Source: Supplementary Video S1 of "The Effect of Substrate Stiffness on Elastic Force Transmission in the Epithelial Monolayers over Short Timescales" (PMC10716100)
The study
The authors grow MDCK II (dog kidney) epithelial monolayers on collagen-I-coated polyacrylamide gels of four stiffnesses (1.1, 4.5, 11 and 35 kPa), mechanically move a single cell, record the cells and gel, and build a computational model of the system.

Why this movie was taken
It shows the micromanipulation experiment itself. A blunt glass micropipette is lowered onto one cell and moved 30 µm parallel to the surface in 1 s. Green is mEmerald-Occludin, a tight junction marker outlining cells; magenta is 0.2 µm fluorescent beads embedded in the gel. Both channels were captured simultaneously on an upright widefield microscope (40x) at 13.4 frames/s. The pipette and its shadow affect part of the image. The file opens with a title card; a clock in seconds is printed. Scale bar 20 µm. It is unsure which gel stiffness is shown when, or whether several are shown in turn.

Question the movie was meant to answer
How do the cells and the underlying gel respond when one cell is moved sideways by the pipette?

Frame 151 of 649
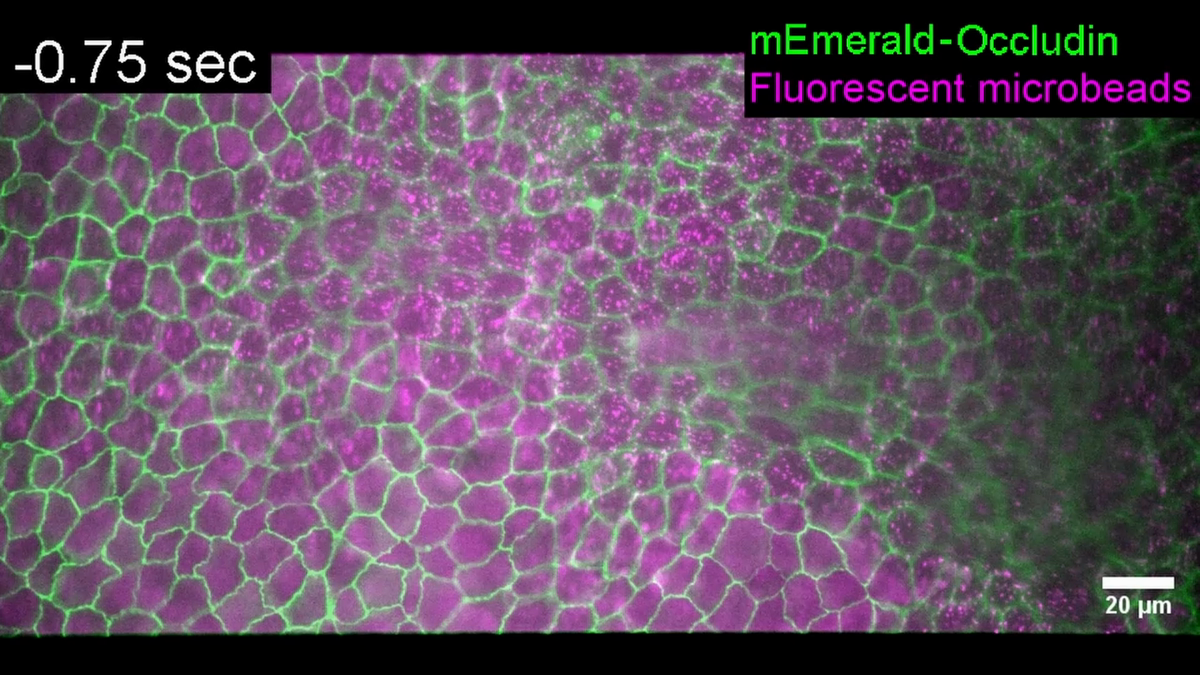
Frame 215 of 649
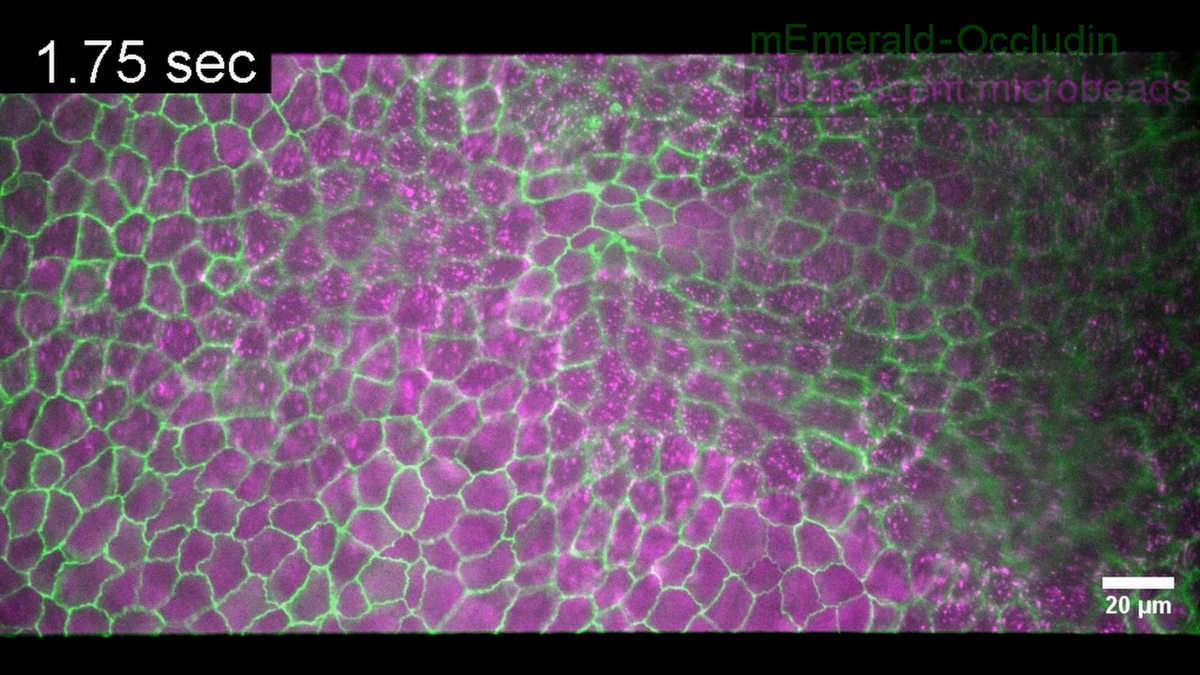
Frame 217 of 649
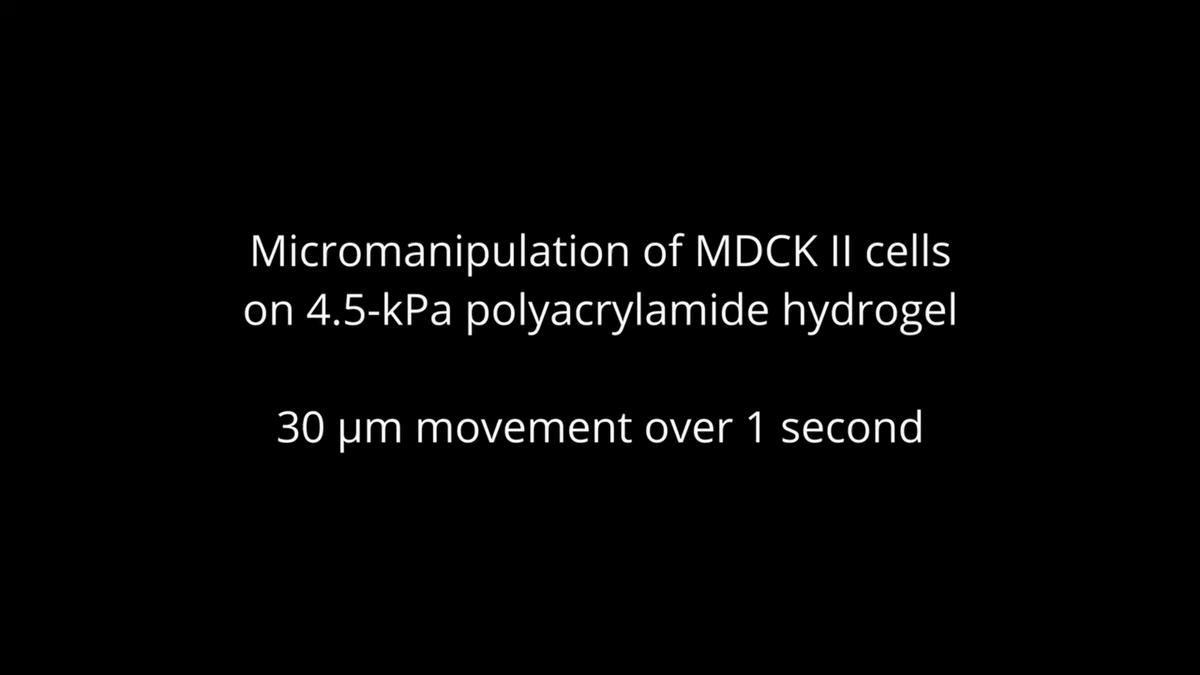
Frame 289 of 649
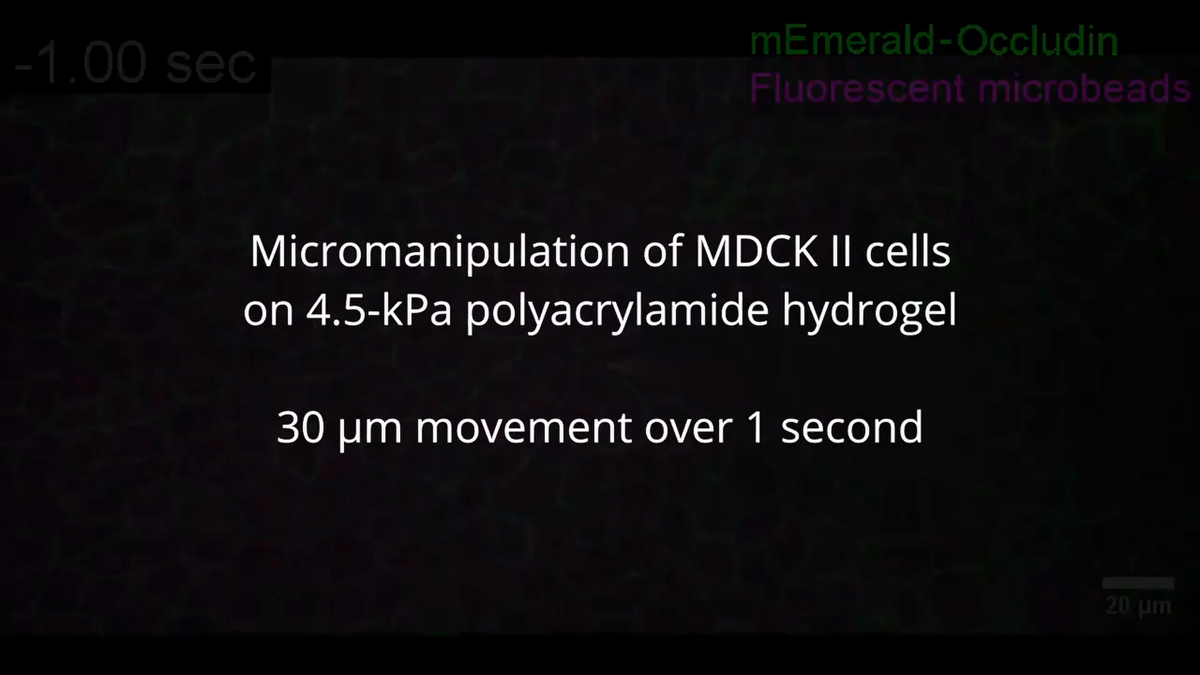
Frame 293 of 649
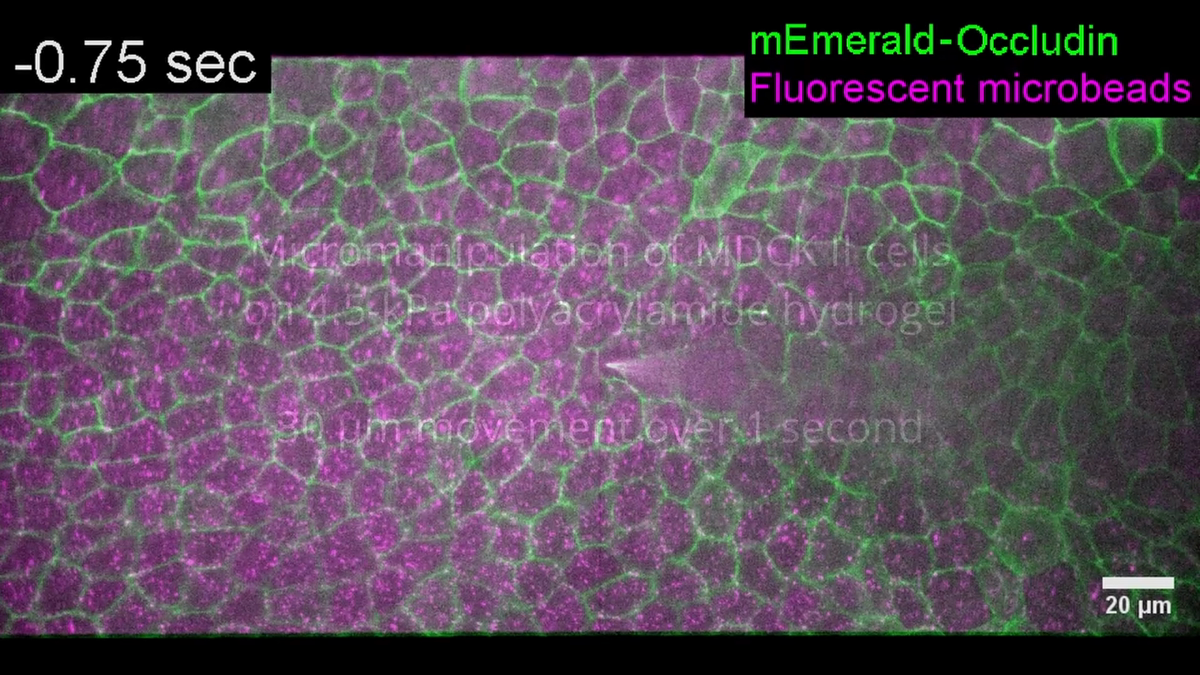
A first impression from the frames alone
The reach of the pull drops in a step between 4.5 and 11 kPa instead of grading with stiffness. Seen: borders behind the start move about 6.6, 5.4, 1.1 and 1.7 µm on 1.1, 4.5, 11 and 35 kPa, and the beads there about 6, 5, 1 and 1 µm. A fourfold stiffening (1.1 to 4.5) changes little, a 2.4-fold one (4.5 to 11) removes most of the motion, and a further threefold one changes little. Established: in an elastic layer on an elastic base, the reach depends on the ratio of layer to base stiffness, and usually changes gradually. Inference: the gel may stop yielding once it is stiffer than the cell layer. Alternatively, the cells may switch mode, for example slipping or shearing on stiff gels, or building different adhesions and cortex during culture. One sheet per gel means that packing or pipette depth could also create the step.

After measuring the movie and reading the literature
Gel motion drops stepwise; cell motion does not
In the four pulls filmed (one per gel), cells and gel behind the pulled cell move about three to five times less on 11 and 35 kPa gels than on 1.1 and 4.5 kPa gels, but the paper's averages over 36 pulls show that cell motion falls gradually and that only the gel's motion drops steeply between 4.5 and 11 kPa.

When one cell in an epithelial sheet is dragged 30 µm, how far the disturbance travels depends on whether the gel below gives way. The first reader noted that behind the dragged cell, motion hardly differs between 1.1 and 4.5 kPa, collapses by 11 kPa, and hardly differs again at 35 kPa.

The cause could not be tested here: there is one film per gel, no intermediate gel, and the other three movies are simulations.

The pixels bear out the pattern in the four pulls. At 25-35 µm behind the start, cells moved 6.1, 6.3, 1.7 and 2.1 µm and beads 5.5, 5.4, 1.1 and 1.2 µm from softest to stiffest; static frames gave under 0.1 µm. To the side of the pull, 1.1 and 4.5 kPa separate clearly, so the step is not everywhere.

The paper's averages over 36 pulls decide the generalisation. Cell motion is graded: displacement of 5 µm or more reaches 47, 34, 26 and 20 µm (Fig 2b). The step in cell reach therefore fails the reader's own refutation test. The 11 kPa sheet filmed is a low example, with patchy occludin and a border-poor strip behind the pipette. Gel motion does drop steeply: maxima 8.9, 7.6, 2.7 and 2.6 µm, with detachment in 0, 29, 82 and 100% of pulls. Even here, 1.1 and 4.5 kPa differ on average 30 µm behind, unlike in the film.

The film adds timing. Near the pipette, beads spring back strongly in both stiff pulls (58 and 19%) and hardly in the soft ones (2-3%), as loosening would produce (inference). Yet peak bead motion before this is already fourfold split, so spring-back is not the main cause. Nor do cells and gel part from the outset: 30 µm behind, the bead-to-cell ratio starts at 0.78-0.89 on all four gels and falls to 0.67 on 11 and 0.52 on 35 kPa. Residual bleed-through might inflate it. An earlier comparison with cells 5 µm behind is withdrawn, because tracking there is poor on 11 kPa.

What remains is small. The paper's spring model misses the 4.5 kPa gel near the pipette (about 4.7 against 7.6 µm) and the 35 kPa gel (about 0.5 against 2.6 µm, Fig S1). Gel moduli taken from recipes, indentation or slip could explain this. Bead-to-cell ratios over time in the authors' 36 recordings, with measured moduli, would decide.

Verdict: right for this film, wrong for cells in general, right for the gel, and the gel result is in the source paper. Searches found no closer experiment.

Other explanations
A. The gel stops yielding once stiffer than the layer (crossover).
- For: the authors cite a monolayer stiffness of 1-5 kPa and suggest saturation; the split is present at peak, before spring-back.
- Against: cells stay graded in 36 pulls; perpendicular cell motion sets 1.1 apart from the other three, a different position; equal bead motion on 11 and 35 kPa is not expected from a linear gel (model about 0.5 µm against 2.6 measured at 35 kPa).
- About 35% as a contributor. Untested.

B. Nominal stiffness is wrong.
- For: mixing ratios with a citation; I saw no modulus measurement in the Methods passage read. It could explain the model's misses at 4.5 and 35 kPa.
- Against: graded cell reach suggests that the gels are ordered as labelled.
- About 25% as a contributor. Untested.

C. Stiffness-dependent adhesions or cortex.
- For: FAK staining rises with stiffness (Fig 4).
- Against: stronger adhesion alone should move the gel more.
- About 15%. Untested.

D. Pipette depth or packing.
- For: lowering varied from a few hundred nm to 1 µm; one film per gel. May explain the low 11 kPa cell value.
- Against: cannot readily explain bead means from 7-11 pulls per gel. I did not measure cell density.

E. Tracking artefact.
- Against: static controls and three windows.
- For, in part: cell tracking within 15 µm on 11 kPa is unreliable (spread 5-8 µm), so ratios in a check that divide by cells 5 µm behind are not relied on.

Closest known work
- PMC10716100 (source, opened): nearest known; same experiment, n = 7-11 per gel. Has the bead drop and detachment; differs from the reader's claim in that cell reach is graded.
- PMC11444768 (opened, passages): nearest outside paper opened. Cell-driven deformation of polyacrylamide gels depends on modulus, thickness and density; its introduction cites work saying large MDCK colonies were insensitive to gel stiffness. Differs: active traction over hours, stromal cells, no imposed pull.
- PMC6148251 (opened, searched for stiffness values, no match; abstract only): AFM of MDCK II layers and junctions. No gel displacement.
- PMC10153286 (not opened; search result): stiffness-dependent traction in monolayers. No imposed pull.
Title-and-abstract searches found no other single-cell pull across gel stiffnesses.
Left as new: only the time course in four films, spring-back and a bead/cell ratio that starts alike and falls on the stiffer gels.

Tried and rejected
- Automatic pipette-tip tracking jumped to junctions.
- I then matched stages by cell motion 5 µm behind, but that tracking is unreliable on 11 kPa and weak on 4.5 kPa, so this argument is withdrawn and replaced by peak bead motion and the local ratio at 30 µm.
- Final spring-back as the whole cause of the bead step: rejected, peaks are already split.
- A decoupled state from the start of the pull: not supported, the ratio at 30 µm starts alike on all four gels.
- Tracking noise as cause at 25-35 µm: rejected.
- Repeat in other movies: impossible, all simulations.

